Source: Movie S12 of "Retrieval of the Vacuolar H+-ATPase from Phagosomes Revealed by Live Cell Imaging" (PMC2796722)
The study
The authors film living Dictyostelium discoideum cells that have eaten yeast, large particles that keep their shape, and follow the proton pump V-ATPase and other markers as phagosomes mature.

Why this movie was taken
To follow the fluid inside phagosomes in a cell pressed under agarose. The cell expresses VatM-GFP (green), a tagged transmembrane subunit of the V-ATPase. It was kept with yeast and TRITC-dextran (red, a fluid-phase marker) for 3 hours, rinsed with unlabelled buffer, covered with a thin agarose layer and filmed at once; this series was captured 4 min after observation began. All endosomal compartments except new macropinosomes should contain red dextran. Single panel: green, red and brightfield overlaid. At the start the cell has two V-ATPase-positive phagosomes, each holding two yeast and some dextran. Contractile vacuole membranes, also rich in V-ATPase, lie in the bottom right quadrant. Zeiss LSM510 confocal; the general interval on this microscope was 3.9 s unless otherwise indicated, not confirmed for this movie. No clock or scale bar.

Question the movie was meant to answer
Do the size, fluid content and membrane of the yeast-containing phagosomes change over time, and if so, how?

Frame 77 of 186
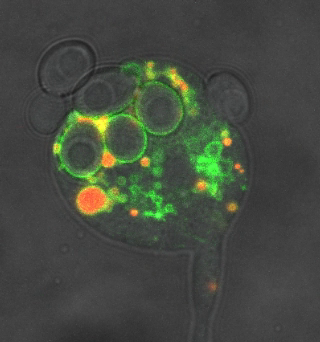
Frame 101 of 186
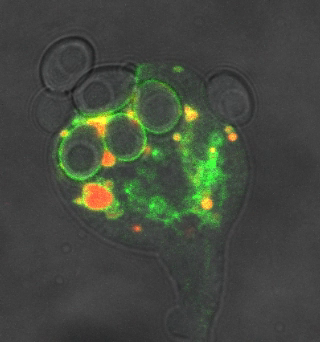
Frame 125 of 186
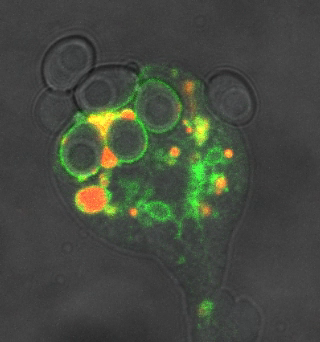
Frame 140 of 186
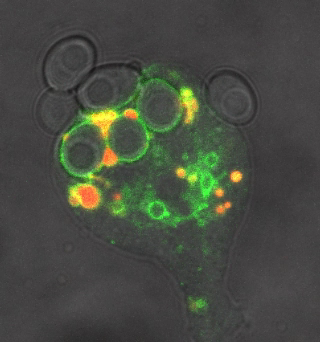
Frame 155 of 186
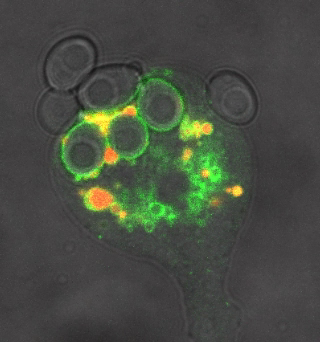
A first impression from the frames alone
V-ATPase stays in the open cup instead of spreading over the cell surface. Seen: for more than 100 frames after exposure, a VatM line follows the yeast's inner side and, beside the partner, reaches the cell margin, while the rest of the cell outline shows no obvious VatM. Known: freely mixing membrane proteins should spread after fusion. Inference: a diffusion barrier at the lip, an actin-supported cup or adhesion to the yeast may retain the pump, or the opening may be very restricted. Part of the line could belong to the neighbouring phagosomes, but the stretch reaching the margin is hard to assign to them.

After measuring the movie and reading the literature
Proton pump lingers beneath a half-expelled yeast
In one amoeba filmed pushing out a yeast, some proton pump stayed for minutes in membrane under the yeast, but the stretch reaching the cell edge faded as the yeast was uncovered, so a fence at the rim is not shown.

The decisive tests of a barrier, photobleaching, actin or surface markers and latrunculin, cannot be run on this movie. What follows is one event in one cell.

A Dictyostelium cell squeezed under agarose expels one yeast from a compartment holding two, before removing the proton pump from it. The first reader saw pump-labelled membrane beneath the emerging yeast, reaching the cell edge for over 100 frames, and proposed that something at the rim holds it back.

Part is real. The yeast's outer face loses its VatM ring between frames 50 and 75 (67 to 2), while dextran between the two yeast drops from about 120 to 23, consistent with opening to the outside. Underneath, a thin VatM line hugs the exposed yeast to the end. It is barely resolved at frames 78-84 (63 against 59) but separate later (73 against 45; finally 55 against 42), dimming by about a third. Most of the bright base overlaps a sealed phagosome and cannot be assigned.

The crucial stretch does not last. The arm reaching the margin holds at 64-79 until frame 112, then falls to 40, 14 and 7 at the yeast surface. Close views show it swinging off the yeast and dimming. A sealed phagosome keeps its brightness (107 to 114), so bleaching is not the cause.

On the bottom-left outline no VatM rim appears. A synthetic rim of 8 counts would have been detected, 3-5 would not, so strong spread is excluded there but dilute spread is not. This fits the first reader's observation, though not uniquely their explanation.

Other movies weaken the barrier. In 2 of 4 (S8, S9) VatM sits as a local patch after the yeast has gone, so locality needs neither cup nor adhesion. S9's patch later flattens from 122 to 66-68 and S8 has VatM on the flank outside its cup, though alignment jumps and prior flank label limit both. The paper reports this patch and its two-thirds loss in 75 s. Fig S2 shows this very cell with the line, unremarked in the passages read; Fig S3 holds one similar still case.

The simplest account is partial release: the line is leftover membrane of the shared phagosome, whose upper shoulder loses pump as it joins the surface. Against this, the underside line outlasts 75 s several-fold if frames are 3.9 s apart (unconfirmed), and another cell sealed within 110 s (Fig 8), so continuity is inferred only. Open fungus-filled cups with a proven barrier are known in macrophages during uptake. What is left as new is one slowly opening exocytic cup retaining pump for minutes; its cause is untested.

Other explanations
1. Diffusion barrier or actin cuff at the lip, about 10%. For: no rim of 8 counts or more on the measured outline; actin near the cup/septum in Fig 8; macrophage precedent. Against: lip arm fades; in S8 VatM also lies along the flank outside the cup (already bright at the first frames sampled, so origin unclear) and in S9 the patch ends lower and flatter (peak 122 to a plateau of 66-68). No actin marker here.
2. Adhesion to the yeast holds the pump, about 7%. For: signal persists only where contact persists. Against: S9 patch is local with no yeast present.
3. All the line belongs to adjacent sealed phagosomes, about 10%. For: positions 105-118 and late arm merge with neighbours; cleft ridge barely resolved at 78-84. Against: ridge resolved from frame 113 to 186; free arm at 77-115.
4. Opening narrow or out of plane, or resealed beneath the yeast, about 3% as sole cause; cannot be resolved in one plane.
5. Bleaching: rejected (sealed control 107-114). A focus change was not separately measured.

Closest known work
PMC2796722 (opened, source; nearest): same event type, VatM patch at the exocytic site and its retrieval. Differs: quantified after the yeast had left. Left as new: in one cell, a pump-bearing line under a still-attached yeast lasting about 100 frames.
PMC5897098 (opened in passages): macrophage frustrated phagosomes around Candida hyphae retain LAMP1 and Rab7 in an open cup behind an actin/integrin barrier, shown by FRAP and lost with latrunculin. Same: endolysosomal protein confined to an open cup round a fungus. Differs: uptake, macrophage, barrier tested.
PMC5900056 (opened in passages): Dictyostelium removes VatM before expelling Cryptococcus. Differs: normal route, no pump-bearing open cup in the passages read.
PMC5450189 (abstract only): WASH/Mroh1, background.

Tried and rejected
- Bleaching, duplicated or spliced frames: rejected.
- Margin test for spread VatM: no bump on the bottom-left arc; injected-rim control detects 8 counts but not 3-5; right margin unusable.
- Perimeter profiles in S8 and S9: S9 flattens to 66-68 over a broad stretch, S8 flank bright outside the cup, both against strict confinement. Alignment jumps in S9 (near frames 170, 208, 245, 270) make widths and rates unreliable, so no diffusion coefficient is claimed.
- S10, S11 unusable, green yeast.
- Literature searches gave no direct description of an exocytic-cup barrier in Dictyostelium.

